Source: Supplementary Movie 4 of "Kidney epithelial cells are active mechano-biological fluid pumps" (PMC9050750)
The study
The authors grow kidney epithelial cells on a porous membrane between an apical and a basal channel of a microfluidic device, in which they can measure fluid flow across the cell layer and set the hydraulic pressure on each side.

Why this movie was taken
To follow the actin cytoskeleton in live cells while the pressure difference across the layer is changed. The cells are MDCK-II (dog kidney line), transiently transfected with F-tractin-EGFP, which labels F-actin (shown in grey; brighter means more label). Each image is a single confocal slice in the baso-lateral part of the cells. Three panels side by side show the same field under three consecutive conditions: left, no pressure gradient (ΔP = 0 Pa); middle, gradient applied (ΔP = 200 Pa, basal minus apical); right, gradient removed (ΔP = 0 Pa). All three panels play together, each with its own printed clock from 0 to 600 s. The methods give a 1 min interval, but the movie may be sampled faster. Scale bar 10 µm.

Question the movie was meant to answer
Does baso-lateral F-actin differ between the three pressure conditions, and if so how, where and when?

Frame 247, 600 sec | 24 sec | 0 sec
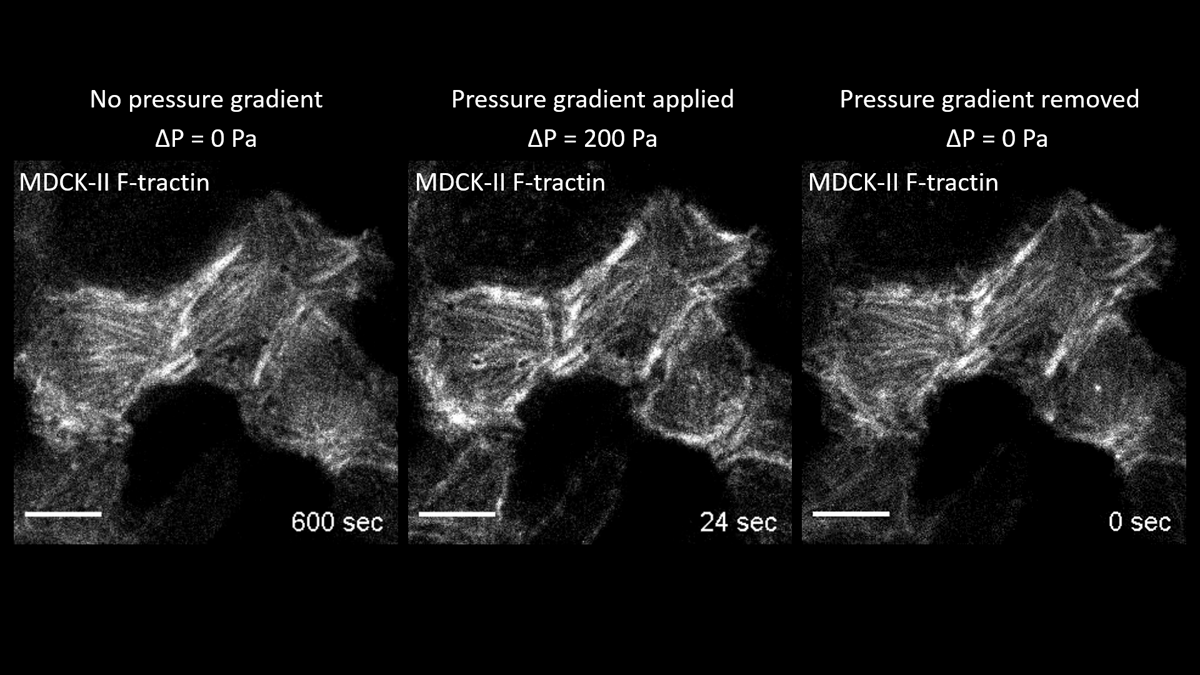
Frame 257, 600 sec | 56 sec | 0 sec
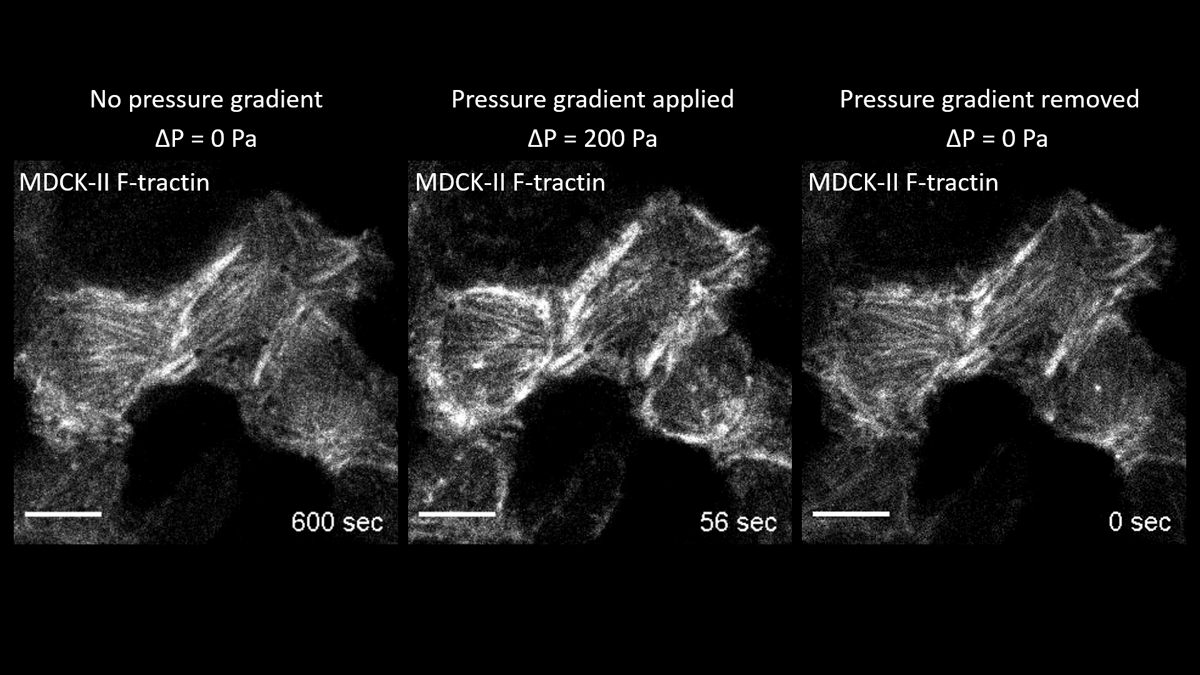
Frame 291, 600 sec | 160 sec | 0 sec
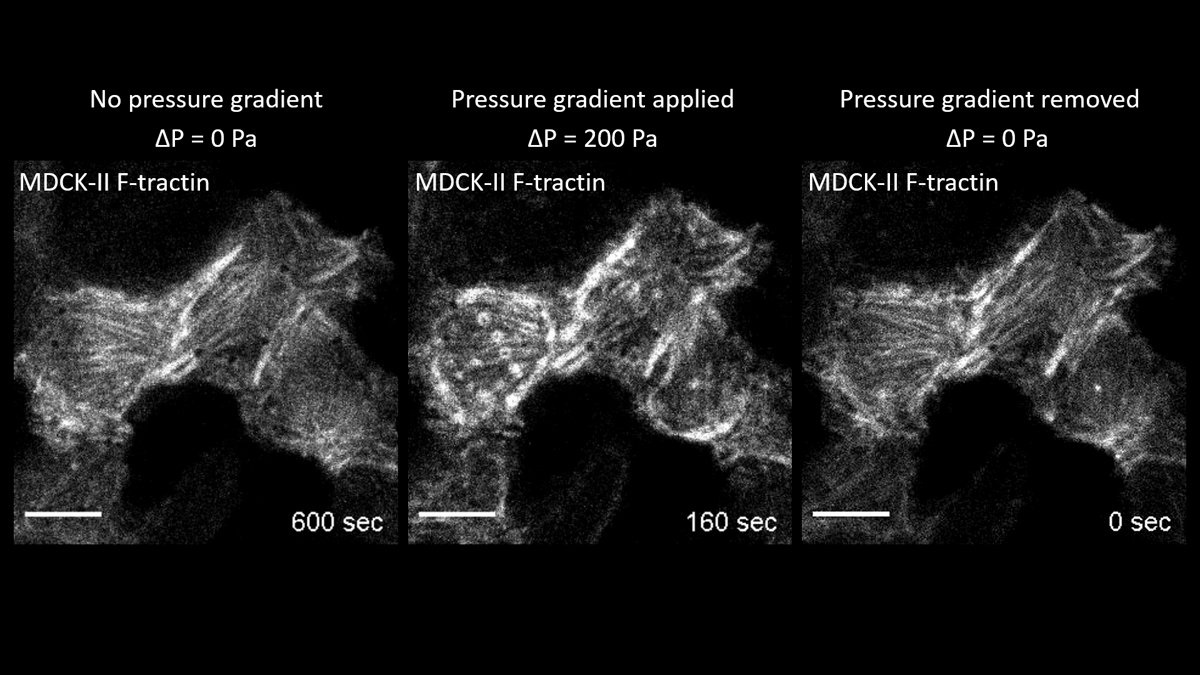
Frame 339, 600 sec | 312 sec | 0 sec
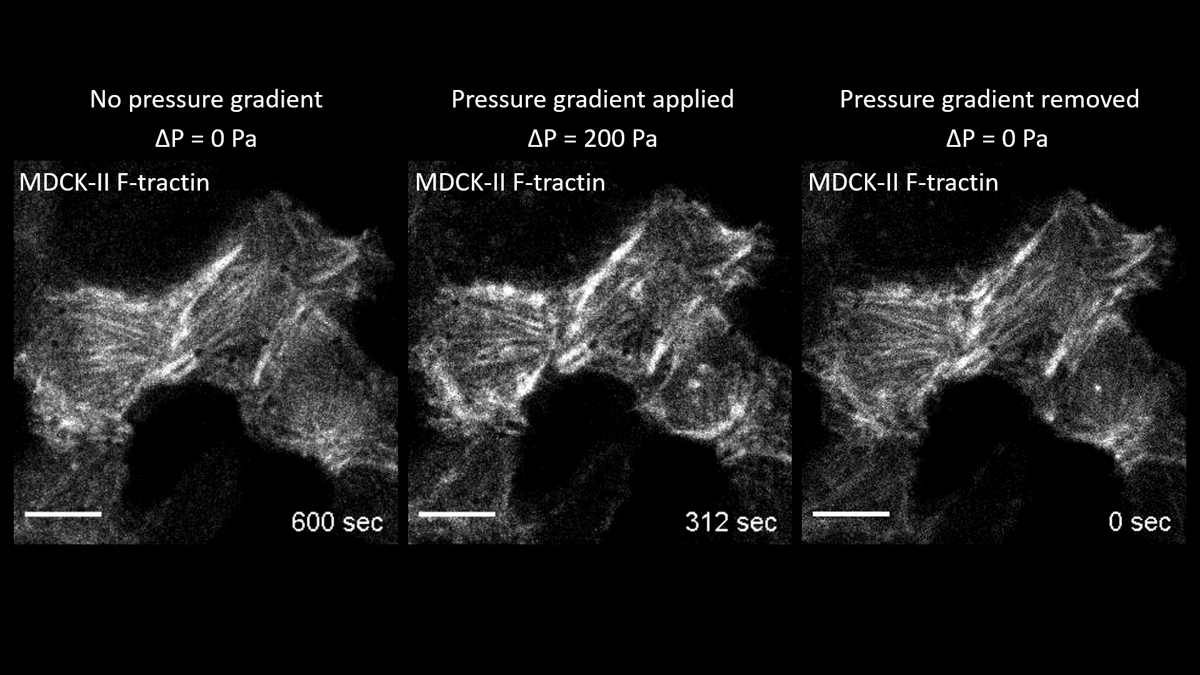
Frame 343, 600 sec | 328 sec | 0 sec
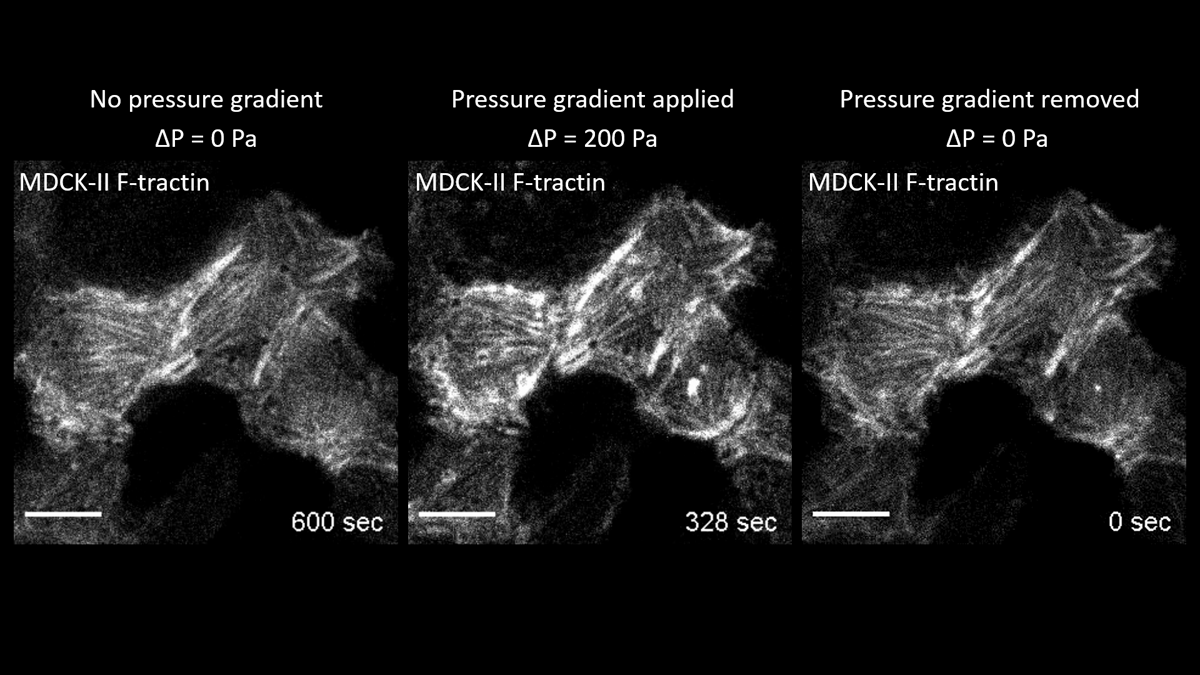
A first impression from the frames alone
Pressure multiplies actin-lined rings that compact into spots and vanish. Seen: under 200 Pa the fan cell fills with roughly 1 µm F-actin rings with dark centres, clear at 120–168 s. By about 232 s several sites are filled bright spots, and by 312 s few remain. Control and recovery show only isolated examples. Established: in endothelium, inverse blebs driven by lumen pressure recruit actomyosin and retract. Inference: the rings may be inward blebs of the basal membrane driven by basal pressure, which would be an unusual epithelial counterpart. Actin-coated vacuoles, macropinosome-like vesicles or podosome-like adhesions would also give rings in a single slice.

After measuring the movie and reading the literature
Pressure makes kidney cells form small actin rings
Raising the fluid pressure under kidney cells makes actin rings appear on their lower side, some of which fill into spots; the authors already report and plot these rings, but all 7 ring sites traced here in one cell lasted over a minute by the movie's clock, against a published 15 seconds.

What cannot be tested comes first: with one actin label in one optical slice, no measurement here shows that these rings contain membrane or fluid, or that myosin closes them. The inverse-bleb mechanism remains an inference.

What is seen is a clear response to 200 Pa in one field. Compact actin sites tracked at one threshold number 14 before, 50 during and 6 after, and the rise survives normalising each panel's brightness. Rings proper are fewer. With a threshold set on the control panel, 14 of 41 uncensored tracks under pressure begin as a dark-centred ring, 7 of 14 in the fan cell, against 0 of 9 before, 0 of 3 after, and about 7% by chance. Ring score falls from start to end in 27 of 41 tracks (p=0.013), yet 27 of 41 never show a measurable ring at the start, and an earlier centre-fill index was not significant. So rings that compact into spots are real but describe a minority: 4 of the 7 ring-first fan tracks lose the ring by the end, and two sites show the radius closing from 0.58 um to the centre in numbers. They do not simply vanish by 312 s; new rings form until late in the pressure period.

The source paper already says most of this. Fig. 3e shows this very cell and names the rings cross-sections of basal invaginations; 3f counts them in 8 cells; 3g plots their shrinkage. Outside it, PMC4490354 shows interface pressure producing ventral invaginations that are resorbed in about 3 min with actin dependence, and PMC9944300 models inward basal blebs. The finding is therefore in the source paper, and known in kind elsewhere.

One discrepancy remains. The paper states a ~15 s lifetime, while Methods give 1 min imaging and the movie clock 8 s. All 7 ring-first fan tracks span at least 64 s. Against this, track life depends on linking: medians are 24-40 s when strict, and the few control tracks are also long under loose linking, 72 s. Figure images matched by eye suggest about 10 s per frame, so the 13 'secs' of Fig. 3g could be 13 frames; that is a guess, and a faster recording or an open-stage definition would also explain it. The Supplementary Information PDF was not available. Fast z-stacks with a membrane marker and basal dye would decide.

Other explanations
1. Sealed actin-coated vacuoles or macropinosomes: also give a shrinking ring in one slice; needs basal dye or z-stack, neither available. About 0.17.
2. Podosome-like rosettes or pressure-triggered actin puncta: the 27 of 41 tracks without a ring at start fit this as well as they fit unresolved dents; in the 14 ring-first tracks the hole comes first, unlike a core-first podosome. About 0.12.
3. Focus shift under pressure: sites start at different times while fibres remain in the slice, but there is no z-stack. About 0.05.
4. Display contrast or noise: excess survives normalisation; 14 of 41 exceeds about 7% chance. About 0.01.
Pore imprint: none of 50 tracks began within 6 px of a persistent dark hole, 5% expected; inconclusive, since bright-blob detection avoids holes and the holes are not shown to be pores.

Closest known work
Nearest: PMC9050750 (source, opened): same cell, rings, pressure dependence, shrinkage and interpretation. Left over: lifetime discrepancy and the filled stage in some sites.
PMC4490354 (opened): hydrostatic pressure at the cell-substrate interface makes ~2 um ventral invaginations that displace actin and are resorbed in ~3 min in an actin- and ATP-dependent way; several cell types. Differs: osmotic or stretch-driven, brief, membrane label.
PMC9944300 (opened): model of basal-to-apical pressure forming inward basal blebs with a contractile actin shell in Schlemm's canal endothelium. Differs: much longer lives, theory.
PMC7603353 (opened): actin envelops endothelial blebs before retraction (52 of 100 retract, 27 persist). Differs: apical-side pressure, blebs protruding basally.
PMC6485462 (inverse blebbing, Gebala 2016): not in the open collection, not read.

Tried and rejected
Against or uninformative, all kept: lenient ring detector, about 55 hits per frame in both control and pressure panels, i.e. it does not separate conditions. Strict linking: median track life 24-40 s in all panels, so life does not differ between conditions by that setting; loose linking gives medians of 104 s under pressure, 72 s before, 64 s after, so long tracks are not unique to pressure. Centre-fill index over 45 tracks not significant. Normalised thresholds of 0.4-0.5 find almost nothing anywhere. Rings at track end in 6 of 41 and 1 of 9. Small control numbers: 0 of 9 and 0 of 3 cannot exclude rates well above zero. Pore test inconclusive.

